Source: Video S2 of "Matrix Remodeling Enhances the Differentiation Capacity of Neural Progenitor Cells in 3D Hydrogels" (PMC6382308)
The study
The authors grow adult mouse hippocampal neural progenitor cells (from dentate gyrus) inside engineered elastin-like protein hydrogels that the cells' own proteases can degrade, and ask how remodelling of the gel affects the cells' state and differentiation.

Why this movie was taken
It is a functional test of cells kept in high degradability gels for 1 week in maintenance medium, then 2 weeks in neuronal differentiation medium. Cells are loaded with Fluo-4 AM, a dye that is brighter when intracellular calcium rises. They were exposed to 50 µM glutamate and imaged immediately, at about 22 °C. Confocal, single z-plane about 2.5 µm thick, one image every 2 s; clock 00:00 to 07:56 min:sec. Intensity is shown in false colour (scale not given; apparently blue low, red high). Numbered arrows 1 to 3 mark cells also identified in a paper figure. Scale bar 100 µm.

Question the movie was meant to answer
Does intracellular calcium change in these cells after the neurotransmitter is added, and if so in which cells and with what time course?

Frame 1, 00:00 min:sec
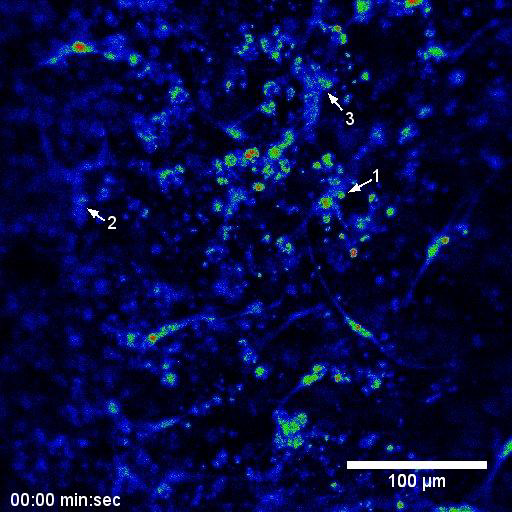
These cells are descendants of adult mouse dentate gyrus progenitors after two weeks in neuronal differentiation medium, inside a gel their proteases can cut open. The culture is probably mixed: neurons at various stages, remaining progenitors and perhaps some astrocyte-like glia. Several cells have elongated bodies and send thin processes tens of micrometres or more through the gel, a neuron-like shape that does not by itself prove neuronal identity.

Resting cells hold cytosolic calcium near 100 nM by pumping it out or into the ER. In neurons, glutamate opens AMPA and NMDA receptors, and the depolarisation recruits voltage-gated calcium channels; in neurons and glia, metabotropic receptors can release ER calcium through IP3. The experiment asks which of these cells have a working response, assuming this is the glutamate recording.

Glutamate has just been added, so this frame is the nearest thing to a baseline. Cells 2 and 3 have mostly dim, diffuse Fluo-4, consistent with low calcium; cell 1 is dim at the arrow but has a bright round core a few micrometres away, inside it or lying against it. Some spindle-shaped somata and many compact round spots a few micrometres across are also bright, but one frame cannot separate high calcium from heavy dye loading; the small spots may be dye-filled organelles, rounded cells or dead-cell remnants. Only change over time will reveal a response.

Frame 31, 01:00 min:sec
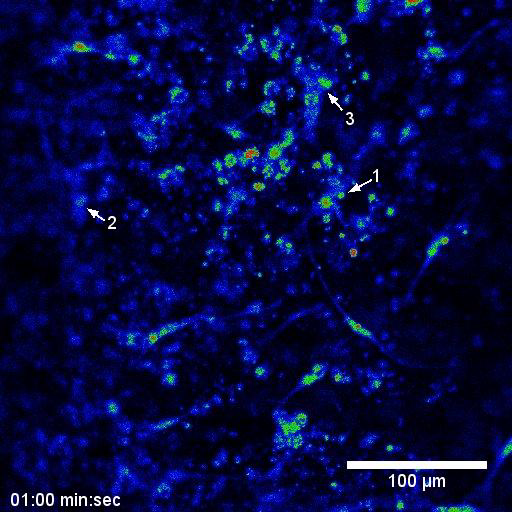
Cell 2 fires a brief calcium transient. Fluo-4 in its soma jumps within one 2 s frame at 00:08, stays near peak to about 00:12, and is roughly two-thirds recovered by 00:40, settling slightly above its start by 00:50. A rise far faster than the fall is expected when calcium enters through channels or leaves the ER quickly and is then removed by slower pumps, probably slowed further at 22 °C. The junction of its branches brightens separately and weakly near 00:28, so cell 2 can raise calcium in one compartment without the other.

Other cells respond too. Two dim, slightly out-of-focus cells about 30 and 60 µm from cell 2 rise at about 00:26 and 00:36. In cell 3, both the compact part at the arrow and the near end of the elongated part start rising after 00:40. Such a spread of delays could reflect glutamate diffusing through the gel or differences in signalling, though spontaneous events cannot be excluded without a baseline.

The bright spindle-shaped cell about 110 µm from cell 2 loses signal steadily from the first seconds, in soma and process, while other spindle cells hold steady. General bleaching does not explain this; it may be recovering from a rise that began before recording. Cell 1 shows no response yet.

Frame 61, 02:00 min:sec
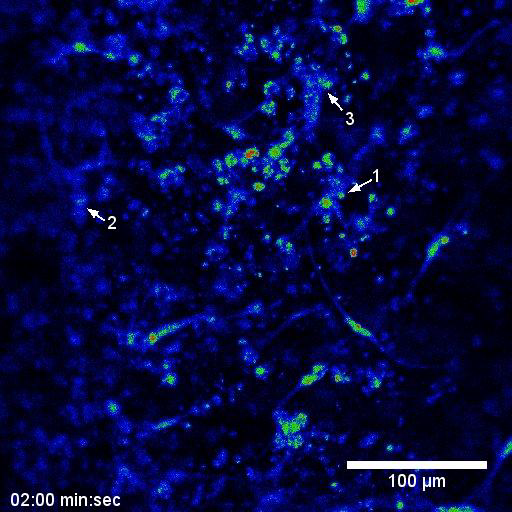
Cell 3 completes a calcium transient, and both of its parts take part. The near end of the elongated portion peaks first, around 01:04 to 01:06, and is back at rest by about 01:24. The compact part at the arrow jumps at 01:06 to 01:08, peaks at 01:08 to 01:10 with a wider lit area, and settles by about 01:40. The far end of the elongated portion brightens only slightly. A lead of a few seconds in the elongated part suggests a calcium signal passing into the compact part of one cell, or between two cells in close contact; a single optical plane cannot decide.

The tens-of-seconds decay fits clearance by the plasma-membrane and ER pumps after channel entry or IP3-driven release. Cell 3 peaks about a minute after cell 2, which argues against one network-wide discharge.

Cell 2's soma stays near rest, but the junction of its branches brightens again around 01:36 and fades within about 15 s. Repeated events there, without the soma, suggest a local calcium source in that compartment. A dim cell at the far edge of the field also fires near 01:44.

The spindle-shaped cell about 110 µm from cell 2 keeps losing signal, more slowly now. Cell 1 still shows no response, and most other cells and round spots hold steady.

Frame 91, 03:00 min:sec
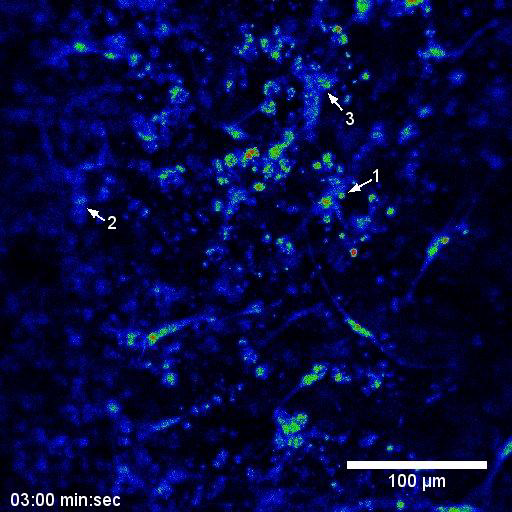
The culture goes through a fairly quiet minute, with no large new calcium transient in the numbered cells. Cell 2's soma shows only a weak, broad rise from about 02:20 that peaks near 02:30 and fades by about 03:00, about a quarter the size of its first transient. Without a sharp onset, it looks more like slow ER release or slight excess entry than a spike. If glutamate is still present, it is not driving large, frequent spikes; AMPA-receptor desensitisation or slow refilling of ER stores could explain this, and these frames cannot tell the two apart.

Cell 3 stays near rest, so its pumps and exchangers hold cytosolic calcium down after its earlier rise. Cell 1 shows no response, and the bright round core beside the arrow holds its level.

Two slower recoveries finish or continue. The dim cell about 60 µm from cell 2, which rose near 00:36, is back near its starting level by about 03:00. The spindle-shaped cell about 110 µm from cell 2 is flattening out. Other spindle-shaped cells and most round spots hold steady, so dye loss or bleaching is minor over this minute and these falls are better explained by calcium clearance in individual cells.

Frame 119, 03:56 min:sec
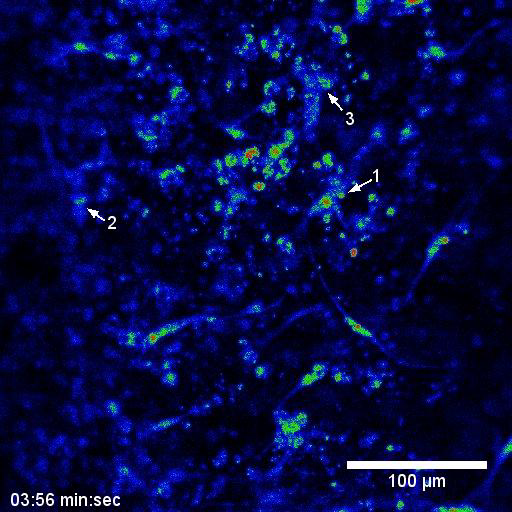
Cell 2 fires a second calcium transient. Fluo-4 in its soma climbs from about 03:38, peaks at 03:44 at roughly two-thirds the height of the first, and is falling by 03:56. The junction of its branches joins in at 03:46, about 2 s later, so this time the two compartments act together. A return after several minutes shows that its calcium source has recovered, for instance because ER stores refilled. Cultured stellate astrocytes oscillate under mGluR5 stimulation (PMC10886878), and in striatal slices putative neurons as well as astrocytes show slow mGluR-dependent oscillations (PMC3893197), so repetition does not identify the cell type.

Cell 1 gives its first response. The lower flank of its soma brightens quite abruptly at about 03:30 and stays raised, while the bright core and the part at the arrow barely change. Calcium is therefore rising in one end of the cell without spreading through it, probably because release or entry there is balanced by pumps and diffusion.

Two dim cells at opposite edges of the field and a thin process below the main cluster also brighten between about 03:14 and 03:26. Their similar timing may be chance, since nothing visible links them. Cell 3 stays near rest.

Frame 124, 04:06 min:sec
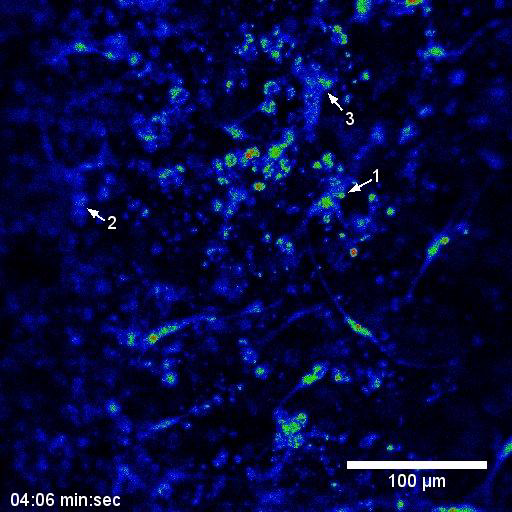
Cell 2 is finishing its second calcium transient, and cell 1 keeps its local rise. Cell 2's soma and branch junction fade toward rest over these ten seconds, about 20 s after their peak, a recovery on the same tens-of-seconds scale as its first. Cell 1's lower flank stays clearly brighter than it was before 03:30, while the core and the part at the arrow remain close to rest. A stable local elevation suggests that entry or ER release at that end is matched by pumps and by diffusion into the rest of the cell, without yet reaching a threshold for spread.

The small changes superimposed on this are shared. The whole field dims at 03:58 to 04:00, recovers by 04:04 and dims again at 04:06, in cells and empty gel alike. Cells would not clear calcium together with the background, so this is a detection fluctuation, and the flicker in the core beside cell 1's arrow carries no calcium information.

Cell 3 stays near rest, and no wave passes between the numbered cells.

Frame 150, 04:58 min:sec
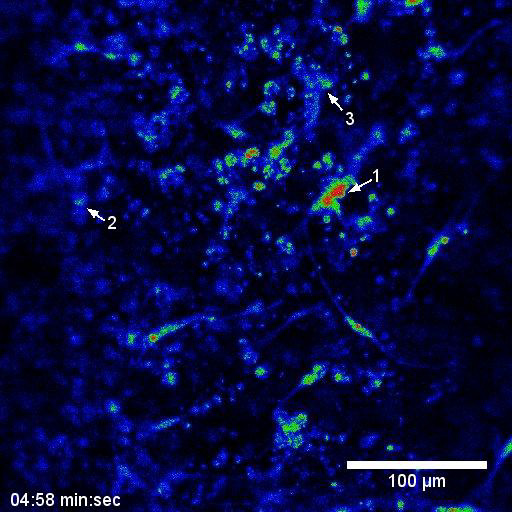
Cell 1 turns its local calcium rise into a cell-wide response, the strongest so far. The lower flank, already raised since about 03:30, climbs in steps to its peak by 04:32 to 04:36. Fluo-4 then jumps across the core and the part at the arrow between 04:34 and 04:44. The core I treated as a neighbour brightens with them, so it is probably part of cell 1 or overlaps it. Most other cells hold steady, which rules out a general focus or detection change.

The signal next travels outward: the branch brightens midway along at about 04:50 and the body at its far end at about 04:56, roughly 47 µm in 20 s, or 2 to 2.5 µm/s. That is far too slow for electrical spread and fits calcium-induced ER release or a diffusing messenger such as IP3. A long local build-up before the jump suggests a threshold. The small body below cell 1 steps up at about 04:54.

A dim, out-of-focus body at the end of one arm of cell 2, more than 200 µm away, also rises from about 04:28 and brightens through 04:58. It starts before cell 1's steep rise, so that rise did not trigger it; a shared cause or chance is possible. Cell 2's soma shows only a weak, broad rise, and cell 3 stays at rest.

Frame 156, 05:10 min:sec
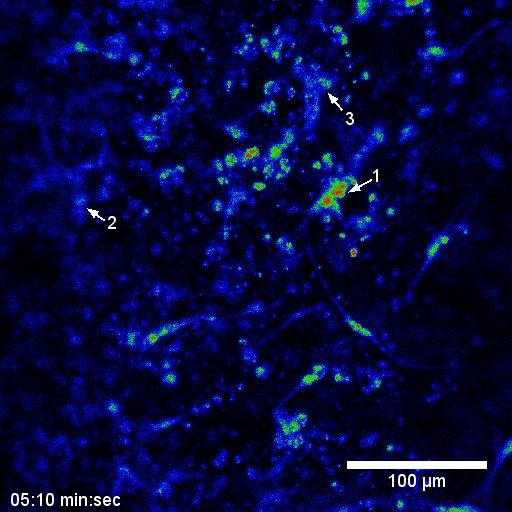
Cell 1 passes its calcium peak while the signal finishes spreading along its branch. The part at the arrow, level since about 04:46, starts to fall after 05:00, and by 05:10 its brightest zone has shrunk to two smaller cores. That flat top is steadier than the usual flicker, so the display is probably near saturation and hides the true peak. The lower flank, which rose first, is already about halfway back to its level before the response.

The branch peaks around 04:58 and begins to fade, while the body at its far end is still rising and peaks only around 05:06. A peak that arrives later with distance fits a slow wave of ER release or a diffusing messenger travelling outward from the soma. Pumps and exchangers now outpace entry or release in the soma first and in the far body last. The small body below cell 1 dims from its own peak but stays above its earlier level.

The out-of-focus body at the end of cell 2's arm reaches its peak around 05:00 to 05:06. Cell 2's soma loses its weak rise, and cell 3 shows no new transient, so cell 1's response has not visibly recruited cell 3.

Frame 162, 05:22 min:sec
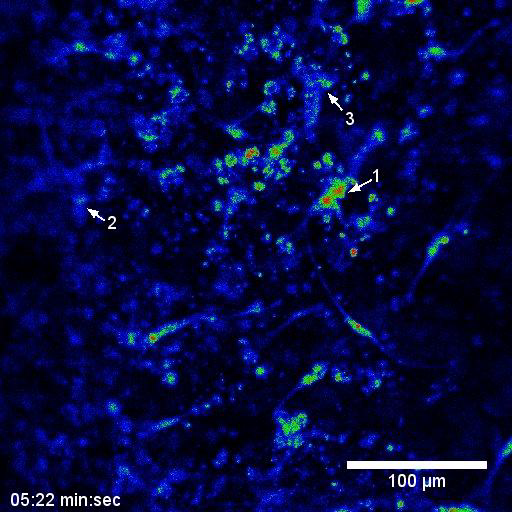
Cell 1 goes on clearing calcium, slowly and throughout. Over these 12 s Fluo-4 falls in the lower flank, the bright core, the part at the arrow and the branch, with no second rise. The flank is furthest along, at under half of its peak rise, and the part at the arrow still keeps about three-quarters of its rise. This order follows the order in which the parts rose, so it need not mean stronger pumping at the edges, although thin margins do have more membrane, and so more pumps, per volume. The part at the arrow may also have been near the top of the display range, hiding some of its early fall. The body at the far end of the branch, which rose last, has barely begun to recover.

About 40 s after the steep rise, cell 1 is still well above rest, whereas cell 2 had cleared roughly two-thirds of its first transient in a similar time. That suggests a larger calcium load, weaker clearance or continuing entry or ER release.

The dim cell about 30 µm from cell 2 fires a second transient, peaking around 05:16, nearly five minutes after its first. Cells 2 and 3 show no change beyond flicker, and the out-of-focus body at the end of cell 2's arm stays raised.

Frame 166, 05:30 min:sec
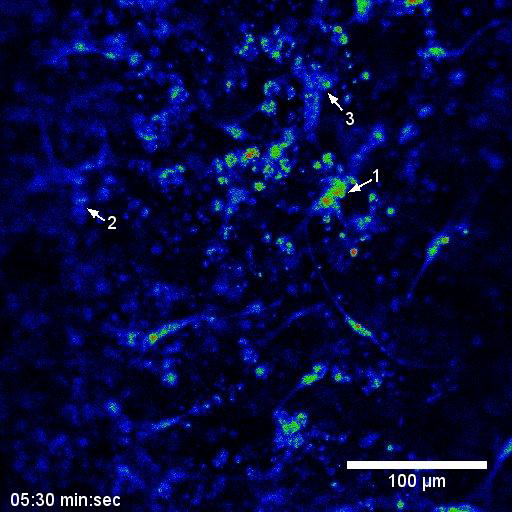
Cell 1 clears calcium only slightly in these 8 s. The part at the arrow and the lower flank are somewhat weaker by 05:30, and the body at the far end of the branch stays high. The whole field also dims a little by 05:30, so only part of this decline can be credited to clearance. About 50 s after its steep rise, cell 1 still has no second peak, which fits one prolonged calcium load being removed slowly, or weak residual entry or ER release nearly balancing the pumps. Its core was bright before the response, so full recovery should return it to that level, not to darkness.

Cell 2 fires again, but only where its branches join: Fluo-4 there rises from about 05:26 and peaks at 05:30, while the soma stays at rest. Together with the junction events near 00:28, 01:36 and 03:46, this shows a compartment that can release or admit calcium on its own. Local IP3-driven ER release or clustered channels could do this; the frames do not tell which.

Cell 3 stays near rest.

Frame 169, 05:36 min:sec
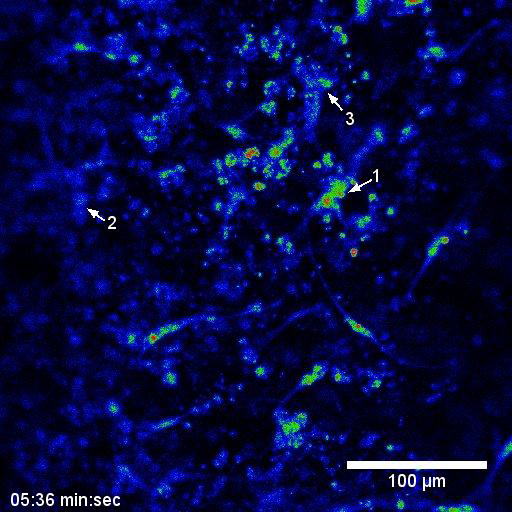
Cell 1 goes on clearing calcium slowly, most visibly from the part of its soma nearest the arrow. Fluo-4 there falls through 05:34 and 05:36, while the core on the far side stays bright. The whole field is slightly brighter at 05:36 than at 05:30, so general dimming does not explain this fall. The lasting core was bright from the start, so it may hold more dye, be thicker, or belong to an overlapping cell. The body at the far end of the branch remains raised.

Cell 2's branch junction is coming down from its 05:30 peak and loses much of its signal within these 6 s. That is quicker than the recovery of the soma after its own transients, as expected for a small event in a thin compartment with much membrane, and so many pumps, per volume. The soma itself stays near rest.

Cell 3's compact part looks slightly brighter at 05:36, but no more than the rest of the field, so it gives no sign of a second response.

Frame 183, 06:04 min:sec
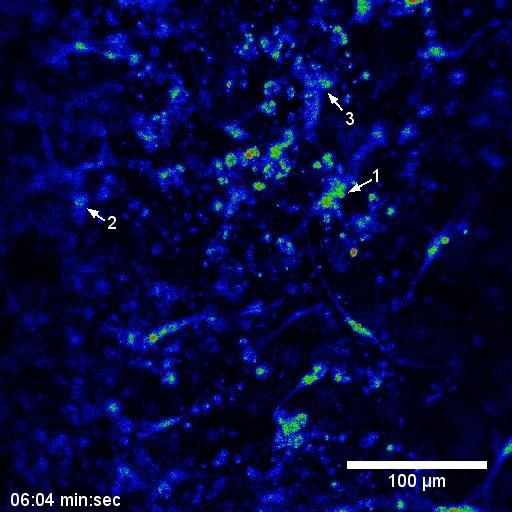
Cell 2's soma fires a third clear calcium transient while cell 1 keeps recovering. Fluo-4 in the soma climbs from about 05:50, peaks at 06:00 at about half the height of its first transient, and is falling by 06:04, without the branch junction. Its weaker rise near 04:56 and its transient at 03:44 came at similar steps, so the soma has been cycling with a period near 70 s. Such regularity fits a cycle of ER release, inactivation and store refilling; glutamate acting on metabotropic receptors could drive it, but spontaneous cycling would look the same.

Cell 1 is not yet back to its level before the response. The part nearest the arrow keeps about half of its rise at 06:04, while the lower flank and the branch have lost about 80 per cent of theirs. The body at the far end of the branch fades clearly in this interval, completing the outward order of rise and recovery. Shared dimming at 06:04 adds a little to these falls. Still, about 85 s after the steep rise there is no second peak, which fits one large load that the pumps are gradually removing.

Cell 3 stays near rest.

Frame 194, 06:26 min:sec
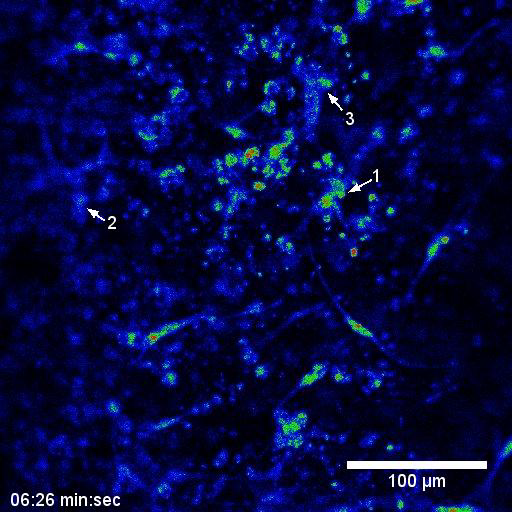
Cell 1 continues to clear calcium, and the part of its soma nearest the arrow is the last to recover. Fluo-4 there still keeps about half of its rise at 06:04 and about 30 per cent by 06:26, while the lower flank and the bright core are back near their level before the response and the branch is close to it. Most unrelated spindle cells and round spots hold steady or look slightly brighter, so general dimming does not explain this fall. Pumps and exchangers therefore still outpace entry or ER release more than 100 s after the steep rise. The core that persists has the brightness of the body seen at the start, so it largely reflects dye loading or an overlapping cell rather than calcium still raised by the response.

Cell 2's soma finishes its third transient, fading to rest by about 06:18. A fast rise and a decay over some 20 s again fit quick release or entry followed by pumping, and the branches take no part. The out-of-focus body at the end of its arm stays raised with little decline, so its calcium source is still active or its clearance is very slow. Cell 3 shows no second transient.

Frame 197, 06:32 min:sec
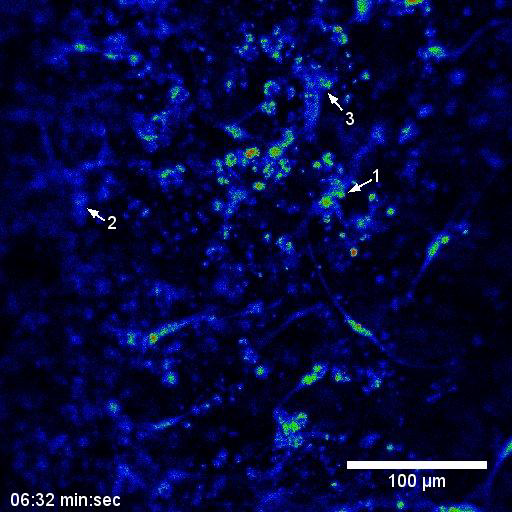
No cell starts a new calcium response in these 6 s, and cell 1's slow recovery cannot be followed further with confidence. Fluo-4 in its remaining core is weaker by 06:32, but the bright spindle-shaped somata and several round spots across the culture weaken too, after a dip at 06:28 and partial return at 06:30. Cells without any earlier response would not be expected to clear calcium in step, so a small focus or detection change is the likelier cause.

Cell 1's part nearest the arrow stays about as weak as at 06:26, with no rebound. This supports real clearance there and gives no sign of renewed entry or ER release nearly two minutes after the steep rise. Cell 2's soma spot does not return, and cell 3's compact part only flickers, so both are probably holding calcium near rest.

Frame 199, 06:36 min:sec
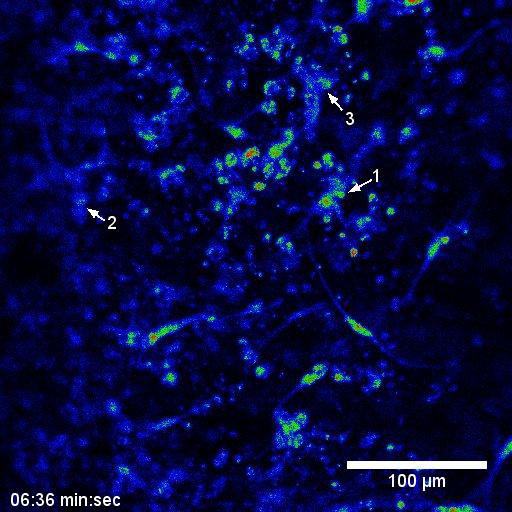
No cell starts a distinct calcium response in these 4 s. Fluo-4 instead strengthens modestly in many unconnected cells at once: the spindle-shaped somata, their neighbouring round spots and several bodies far from cell 1 all regain signal by 06:36. A glutamate-driven or network response would more likely favour certain cells or spread between them, so this shared change is probably the focus or detection shift of 06:32 reversing. Such a quick return also confirms that the earlier dimming was not calcium being cleared.

Cell 1's remaining core brightens slightly along with the others, so it gives no evidence of renewed entry or ER release. The part nearest the arrow stays far below its peak, so the recovery there has held for about two minutes after the steep rise. Cells 2 and 3 show only flicker, consistent with calcium held near rest.

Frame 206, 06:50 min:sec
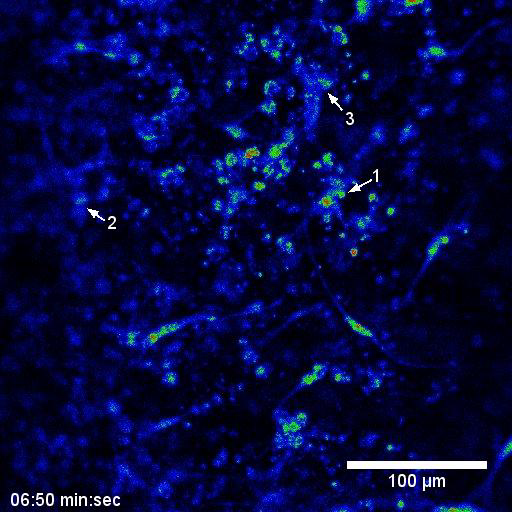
No numbered cell mounts a new calcium response in these 14 s. Cell 1 has settled into a slow late phase. The part of its soma nearest the arrow stays far below its peak, while the remaining core flickers without a lasting rise and is as bright at 06:50 as at 06:36. Many unconnected cells and round spots, including the body at the far end of cell 1's branch, are slightly dimmer by 06:50, so this small shared loss probably reflects focus or detection rather than calcium clearance.

The core's persistence more than two minutes after the steep rise fits a dye-rich region or overlapping cell better than continuing ER release, though a small sustained entry cannot be excluded.

Cell 2's soma spot looks a little brighter at 06:50, but within its usual flicker, and its branches do not follow. Cell 3 stays near rest. Cell 1's large response has still not visibly triggered either, which gives no evidence of working synaptic or gap-junction coupling between them.

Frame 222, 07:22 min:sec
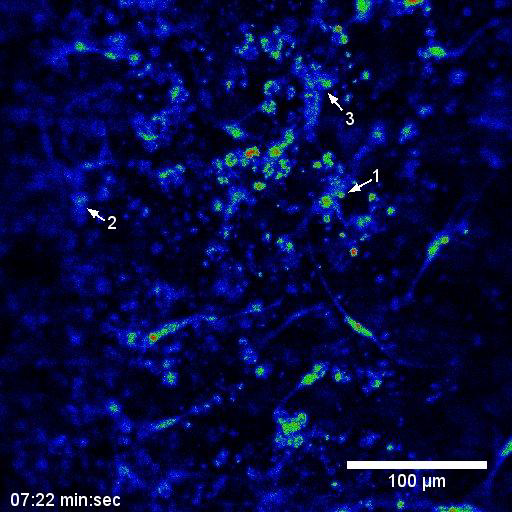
Two calcium events occur while cell 1 nears the end of its recovery. Cell 2's soma fires again: Fluo-4 climbs from about 07:06, peaks at 07:10 to 07:14 at about half the height of its first transient, and is falling by 07:22, with the branches silent. It comes about 70 s after the transient at 06:00, as the earlier spacing led one to expect, so this soma behaves as a slow calcium oscillator, probably through repeated ER release and refilling.

A dim structure far beyond cell 3, away from the main cluster, brightens steeply from about 06:54, reaches two to three times its earlier signal by about 07:05 and stays there. Cells lying 20 to 50 µm from it do not change, so a focus shift is an unlikely cause. It is probably an out-of-focus cell making a sustained calcium response, unlike cell 2's brief ones. The dim cell about 30 µm from cell 2 also fires a third transient near 07:20.

In cell 1 the part nearest the arrow keeps only about a tenth of its rise by 07:22, more than 2.5 minutes after the steep jump, although the field is slightly brighter than at 06:50. Cell 3 brightens only with its neighbours.

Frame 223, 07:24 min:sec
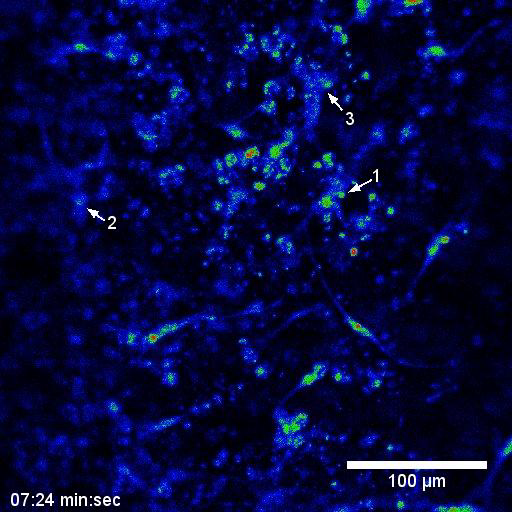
No cell starts a calcium response in these 2 s. Fluo-4 weakens slightly almost everywhere: in the small body below cell 1, cell 3's compact part, many unconnected round cells, thin processes and the empty gel between them. Cells would not clear calcium together with the background, so this is a change in detection across the whole field and not a physiological event.

Cell 1's core barely changes, and the slight dip adds nothing to the case for continued pumping; the part nearest the arrow shows no rebound. Cell 3's slight brightness at 07:22 has gone with the rest of the field, so it was not a response. Cell 2's soma is still finishing the transient that peaked near 07:12, and the dim structure far beyond cell 3 keeps its raised level relative to its surroundings, which supports a sustained rise there.

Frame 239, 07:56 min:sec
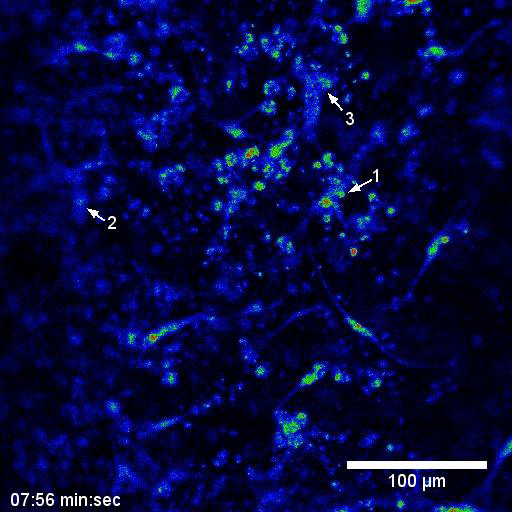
No numbered cell mounts a new calcium transient in these last 32 s. Cell 2's soma returns to rest by about 07:30. Cell 1's part nearest the arrow holds about a tenth above its level before the response, so its pumps and exchangers have nearly finished clearing the load; the core has long been back at its original brightness. Cell 3 stays near rest. The dim structure far beyond cell 3 remains bright, and the dim cell about 60 µm from cell 2, which fired near 00:36, begins to rise again at about 07:50. Spindle-shaped somata and round spots largely keep their Fluo-4 signal, which fits dye-rich or chronically high-calcium cells rather than responding ones.

Over the whole movie, cells 3 and 1 each made one large rise, at about 01:10 and 05:00. Cell 2's soma fired at 00:10, 03:44, 06:00 and 07:10, with weaker rises near 02:30 and 04:56. From 02:30 on these events come about every 70 s, and its branch junction often fired separately. Such staggered and partly rhythmic events suggest cell-by-cell excitability rather than a synchronised network. Cell 2's first transient fits a glutamate response best by timing; cell 1's late one could be spontaneous. Without a pre-stimulus baseline or receptor blocker, neither cause nor neuronal identity is proven.

